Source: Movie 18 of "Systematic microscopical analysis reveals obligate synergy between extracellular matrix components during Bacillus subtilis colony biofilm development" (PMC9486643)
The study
The authors grow colony biofilms of B. subtilis on agar, film them by time-lapse confocal microscopy at several stages and positions, and compare the wild-type strain NCIB 3610 with mutants lacking single components of the extracellular matrix.

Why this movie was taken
It views the biofilm-agar interface, from below through a thin agar layer, in a region near the expanding edge. Three panels, by their labels: NCIB 3610 (wild type, left), bslA mutant (no BslA, a hydrophobin-like coat protein, middle) and tapA mutant (no TapA, which may anchor TasA fibres to cells, right); the text mentions tasA for this comparison, so the third strain is slightly uncertain. About 20% of founding cells express GFP constitutively (white); the rest are unlabelled, so dark areas are not necessarily empty. The colony interior is probably on the left and its outside on the right. The clock gives approximate colony age, 12 h to 26 h 42 min, about 18 min per frame. Grown at 30 °C. Scale bar 100 µm.

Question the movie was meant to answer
How does material at the underside of the colony behave over time, and does this differ between strains?

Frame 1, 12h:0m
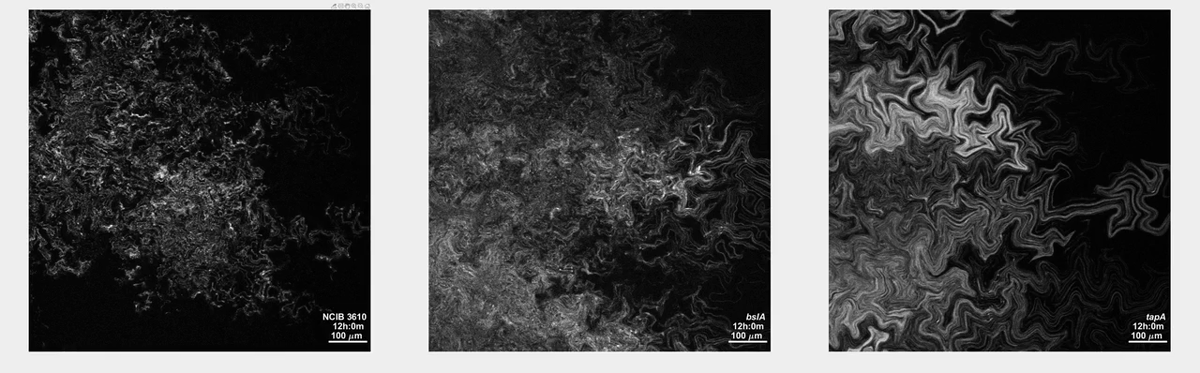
A *Bacillus subtilis* colony biofilm is a clonal sheet of rods that grow, divide and often stay joined end to end as chains, embedded in secreted exopolysaccharide and TasA protein fibres, with a BslA coat known to make its surface water-repellent. Elongating chains that are hemmed in by neighbours and gripped by agar are compressed, so they buckle and fold; the matrix probably sets how well they stick, slide and bundle. Removing BslA or TapA therefore tests which components govern how the basal layer moves, or stops moving, as the colony ages.

At 12 h, all three strains have already laid down folded chains against the agar. Because GFP marks only some founders' descendants, each bright patch is probably a lineage, and dark gaps may hold unlabelled kin. Wild-type chains form a fine, short-range tangle. The *bslA* mutant is similarly tangled inside, but toward the edge its chains open into separate, roughly parallel loops, perhaps because younger, less crowded chains have folded less. The *tapA* mutant keeps its chains in broad parallel bundles that zigzag together over tens of micrometres, as if neighbours buckle collectively. Weaker anchoring between cells and matrix, or more persistent chaining, could explain this; one frame cannot separate these, nor show whether anything is moving.

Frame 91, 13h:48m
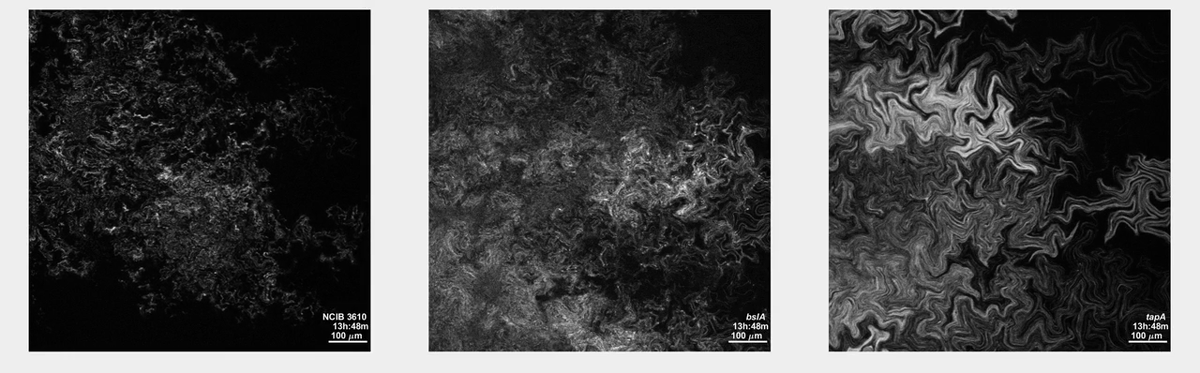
The basal layer is being pushed outward in the wild type and *bslA*, while *tapA* answers mostly by folding its chains where they lie. In NCIB 3610, chains and kinks keep their arrangement, but they are carried as a sheet: about 12 µm toward the colony edge through the middle of the field in under two hours, 8 µm near the edge and only 3 µm in the interior, which has already stopped by the end. Because neighbouring regions move by different amounts, stage drift cannot explain this. Growth pressure from behind, on a layer stiff enough to move without shuffling, probably does. The wild type's sparse outermost chains also shorten into tighter loops.

The *bslA* layer shows the same gradient, from about 1 µm inside to 10–12 µm edgeward, but its open edge loops also fold into a tighter mesh. In *tapA*, inner bundles stay put and only the outer chains push outward while their zigzags sharpen. This fits elongation under confinement, since friction on a lengthening *B. subtilis* chain makes it buckle (PMC6533293). The layers may differ in how well they transmit push rather than crumple.

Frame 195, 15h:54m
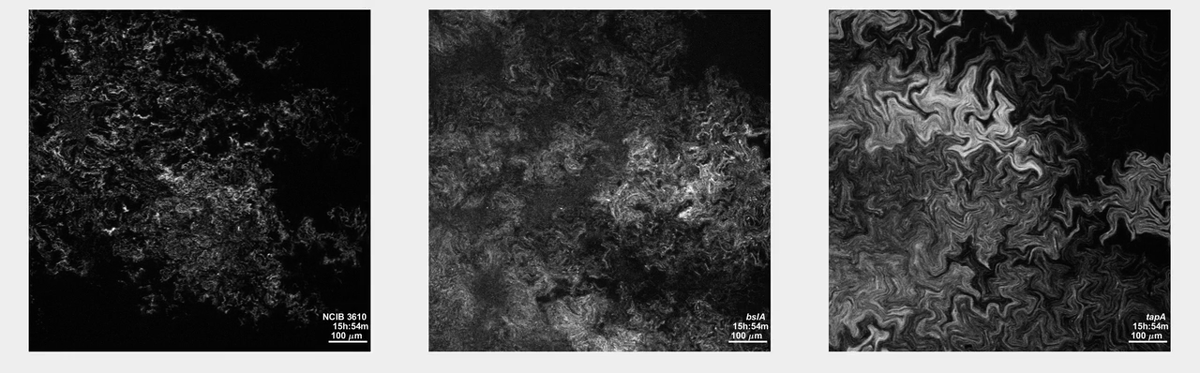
The interior of the wild-type basal layer has reversed and now creeps back toward the colony centre, while cells nearer the edge still move outward. Over these two hours, inner chains shift about 5 µm inward and edgeward chains about 9 µm outward, so the sheet is being stretched between them by roughly 2 percent. Chains keep their neighbours, so the cells are carried and are not rearranging. Outward growth pressure has probably faded inside, and something further in now draws the layer back.

In *bslA*, the interior has just stalled, the middle and edge still advance 8–12 µm, and edge loops crumple into a finer mesh. Between its inner lineages, dim hazy strips are appearing; inside them the fine texture changes completely from one image to the next, unlike in the chains beside them. They are probably fluid-filled spaces holding loose, perhaps swimming, cells.

The *tapA* interior keeps its folds and barely moves. Its lineage nearest the edge packs into tighter, thicker zigzags, so folding continues longest in the outer, probably younger, cells.

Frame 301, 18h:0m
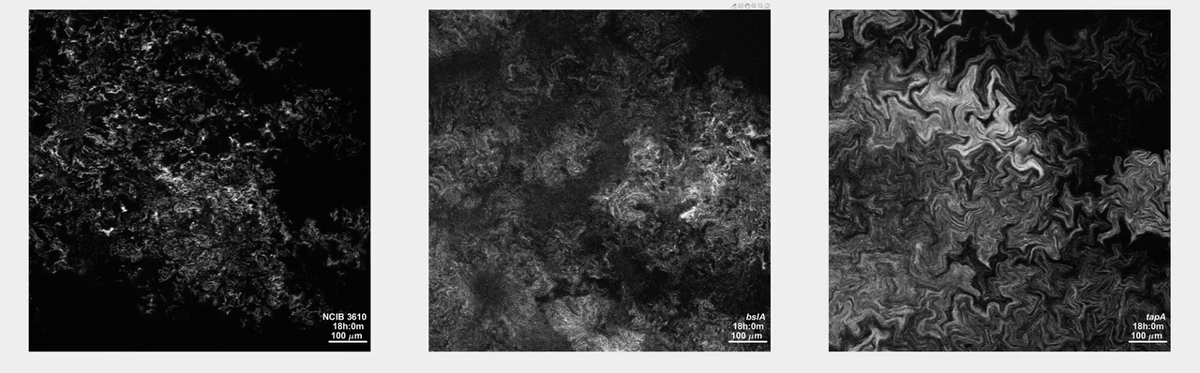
The inward reversal is spreading outward through both the wild type and *bslA*, while *tapA* is coming to rest. In NCIB 3610, inner chains retreat 5–6 µm over two hours, the middle is turning, and edgeward chains still advance 5–8 µm. In *bslA*, the interior has now turned too, at about 6 µm inward, while cells nearer the edge move out by 8–10 µm. The boundary between outward and inward motion therefore moves toward the edge, as if each region stops pushing outward when it reaches a certain age or thickness.

The hazy strips between inner *bslA* lineages lengthen and join into branching seams, and chains beside them keep their form. In other *B. subtilis* colonies, folds at the agar interface enclose channels with weak GFP inside and bright walls (PMC7823598), so the layer here may be lifting into similar channels as it is stretched.

The *tapA* bundles hold their large zigzags and shift only 1–2 µm. The lineage nearest the edge still compacts a little, its folds becoming finer, probably from residual elongation under confinement.

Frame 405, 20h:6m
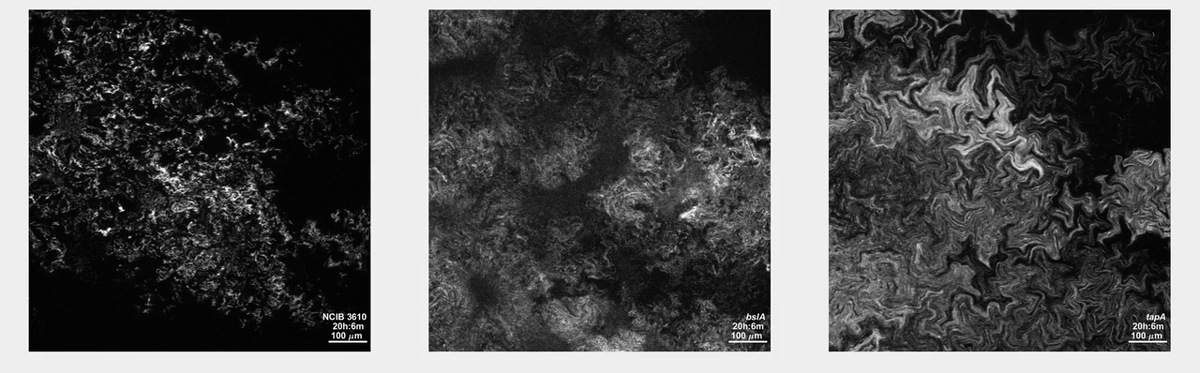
Most of the wild-type and *bslA* basal layers are now being drawn toward the colony interior, while *tapA* has stopped refolding. In NCIB 3610, inner and middle regions retreat 5–8 µm in two hours and only cells nearest the edge still advance, by about 3 µm. The *bslA* interior retreats faster, about 13 µm, while its edgeward lineages still move out 2–7 µm, so the sheet is being pulled apart along the colony's radius. In both strains, chains keep their neighbours within each patch.

The *bslA* seams remain dim and structureless while the inner lineages beside them begin to brighten and others dim. Chains coming into or leaving the focal plane as the sheet moves or flexes would explain this more simply than cell death, though nothing here reports viability or height.

The *tapA* zigzags now hold almost perfectly, including in the lineage nearest the edge. This strain's basal layer thus folds early and then sets in place, without the reversal seen in the other two, so a layer without TapA may not transmit pull from its surroundings.

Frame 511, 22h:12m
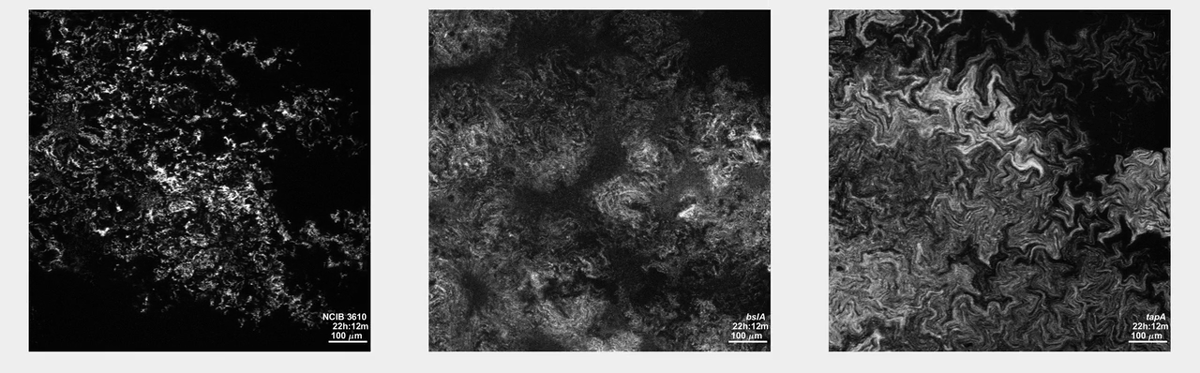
The pull toward the interior now dominates both the wild type and *bslA*, and in *bslA* it has sped up. Inner *bslA* lineages travel 17–20 µm inward in two hours, the middle about 8 µm, and only the outermost cells have yet to turn. NCIB 3610 retreats more gently and evenly, by 4–6 µm, with its edgeward cells just turning. Chains keep their folds within patches, so the sheet is dragged along and is not flowing. Growth pushing out from behind cannot produce this direction. Tension from wrinkles rising further in, or from swelling or drying of matrix and agar, could.

Inner *bslA* chains brighten and sharpen as they move, while the lineage nearer the edge dims, and small round dark spots dot the inner patches. The brightness changes fit cells shifting in height or focus; renewed GFP production is also possible. The spots could be fluid pockets or places where cells have detached or died.

The *tapA* folds, including those nearest the edge, are unchanged and move only 1–3 µm, within what slow drift could cause.

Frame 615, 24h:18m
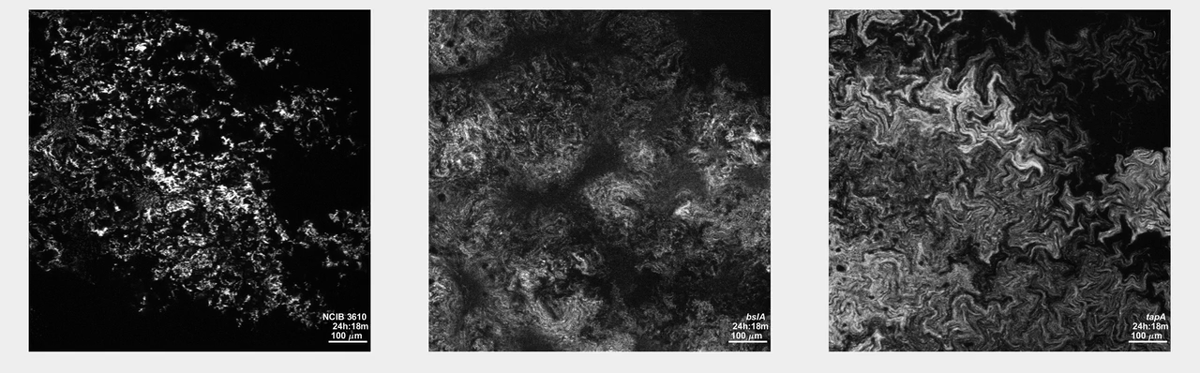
The whole *bslA* basal layer is now retreating toward the colony interior, fastest inside. Inner and middle lineages move 14–18 µm in two hours and edgeward ones 4–8 µm, so the turn that began in the interior has reached the edge. Neighbouring patches move at different speeds and in slightly different directions, which rules out simple stage drift, yet chains within each patch largely keep their arrangement. The seams between patches are probably where the layer gives way.

NCIB 3610 also continues inward, by 4–5 µm everywhere. Its earlier gradient has flattened, so this part could be uniform drift of agar or stage as well as tissue motion. Its chains, continuous threads early on, are now bright short segments that keep their relative positions.

Inner *bslA* chains continue to sharpen. In *tapA*, zigzags hold their shape while inner chains brighten and small round dark spots open among them, so these late changes do not depend on the sheet being dragged. The *tapA* layer itself moves only 1–3 µm, and outward.

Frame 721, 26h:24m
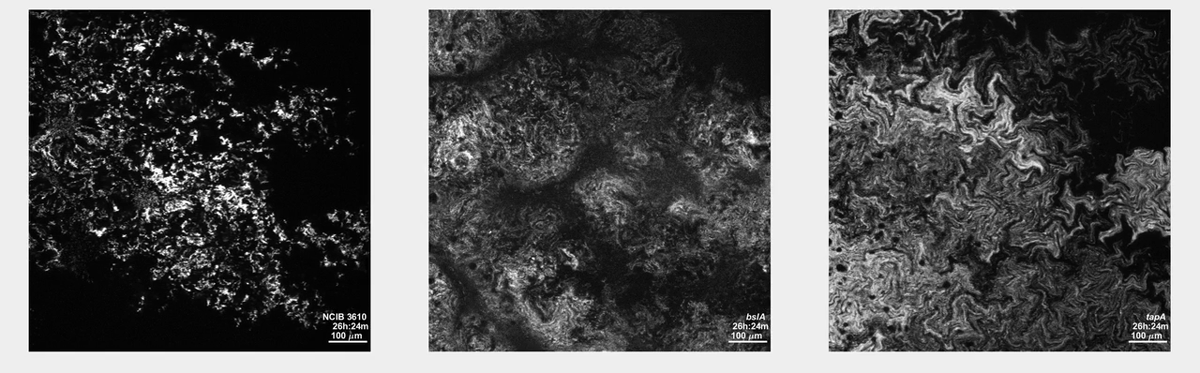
The *bslA* basal layer keeps retreating toward the interior, and the fastest zone has moved outward. Lineages on the edgeward side of the inner seam now travel 15–30 µm in two hours, while the ring-shaped cluster across the seam and its inner neighbours slow, some to about 6 µm, and cells nearest the edge move about 9 µm. Patches are therefore closing on the seam from the edgeward side, and the seam narrows and gains crisper borders. Chains inside each patch largely keep their folds. A channel pinched between approaching patches, or a wrinkle steepening over it, would look like this; a height profile would be needed to tell.

In the wild type, all regions drift inward together by about 4 µm, more slowly than before, with chains and kinks in the same relative order. Uniform agar or stage movement could contribute to this.

In *tapA*, the zigzags hold while inner bundles sharpen and their round dark spots become more distinct. Its layer still shows no inward pull, moving only 1–3 µm outward.

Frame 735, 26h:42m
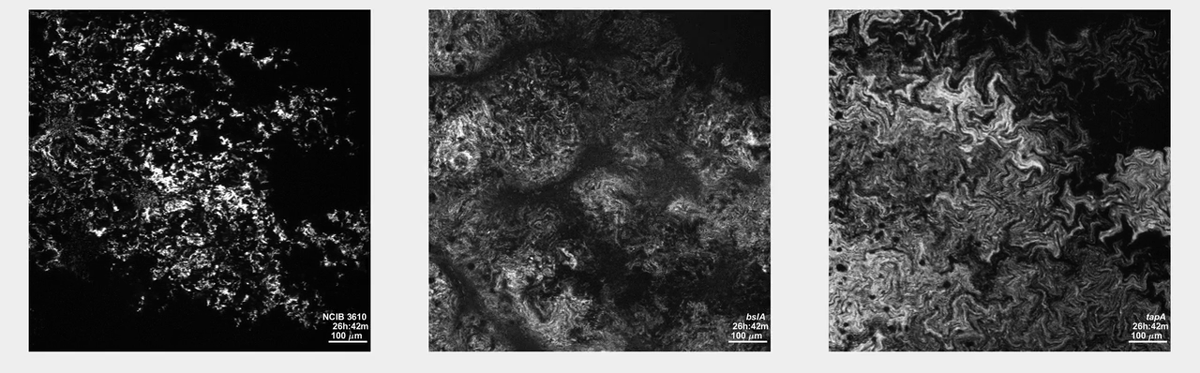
The *bslA* basal layer is still deforming unevenly as the movie ends, and its cells are being carried rather than rearranging. Over these 18 minutes, lineages on the edgeward side of the inner seam creep about 4 µm further toward the presumed interior, close to the average pace of the previous two hours, while the ring-shaped cluster across the seam barely moves. Chains keep their folds within each patch, so the strain is probably taken up at the dim seams. This fits local compression with wrinkling or lifting, but uneven agar settling remains possible.

Wild-type kinks and *tapA* zigzags show no clear change; at the wild type's recent pace, so short an interval would move it only about half a micrometre. The three layers have ended differently. The wild type moved out and then gently back as one sheet, *bslA* did so further and broke into patches moving at different speeds, and *tapA* folded early and then stayed put. Losing BslA may leave the layer less firmly held or more strongly pulled, which this movie alone cannot prove.

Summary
In a *B. subtilis* colony, rods stay joined in chains inside a secreted matrix, and chains that elongate while held by neighbours and agar buckle into folds (PMC6533293). At the underside, the wild type and *bslA* layers also move collectively, outward first and then back toward the interior. In the wild type, middle and edge regions advanced about 17–28 µm while chains kept their neighbours. The interior reversed at about 14 h, the middle at 16–17 h and the edge at about 20 h, after which the sheet crept inward by roughly 2 µm per hour. In *bslA*, edge loops first crumpled into a mesh, the edge advanced about 35 µm, and reversal swept from about 14–16 h inside to 21–22 h at the edge. Its return was larger and uneven: inner lineages ended about 50 µm further in, and dim seams joined between patches. In *tapA*, aligned bundles sharpened and compacted their zigzags, mostly before 16 h and ending by about 18–20 h nearest the edge, then stayed in place. Growth pressure probably drove the outward phase; wrinkling further in, swelling, drying or agar deformation could drive the return.

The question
The movie answers this in part. Underside material in the wild type and *bslA* moves outward, then reverses, and the reversal travels from interior to edge (compare 12 h, 15 h 54 min, 20 h 6 min and 24 h 18 min). Because inner and outer regions move in opposite directions at the same time, stage drift cannot explain it, although the wild type's slow, uniform late motion could include drift. *tapA* shows local folding and then rest, with no reversal. Companion fields of *eps* and *tapA tasA* colonies over the same hours also lack one, so a layer that moves back as a sheet may need both exopolysaccharide and the TapA–TasA system, but not BslA. One field per strain, uncertain matching of distance from the edge, and unlabelled cells leave the cause open.

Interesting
1. Dim seams in *bslA* join into a branching network by 18 h. Their haze is slightly brighter than the area outside the colony, and its fine texture changes completely between images, even after correcting for movement, while chains beside them persist. They may be channels holding swimming cells; channels with weak GFP and bright walls are known at this interface (PMC7823598). Fairly sure of the seams, unsure of swimming. Smaller dim patches in the wild-type interior may be similar. Test with second-scale imaging, a flagella mutant and z-stacks.

2. Small, round dark spots appear among inner *bslA* chains by 20–22 h and inner *tapA* chains by 24 h, and are not obvious in the wild type. They could be fluid or gas pockets, local detachment or dead cells. Low confidence. Test with a viability dye, a fluid tracer and reflection imaging.

3. Wild-type threads become bright short segments between about 16 h and 22 h, while keeping their relative positions. Chains may break up or differentiate, cells may accumulate GFP, or focus may change. Low confidence. Test with membrane dye, and with sporulation and matrix-gene reporters.

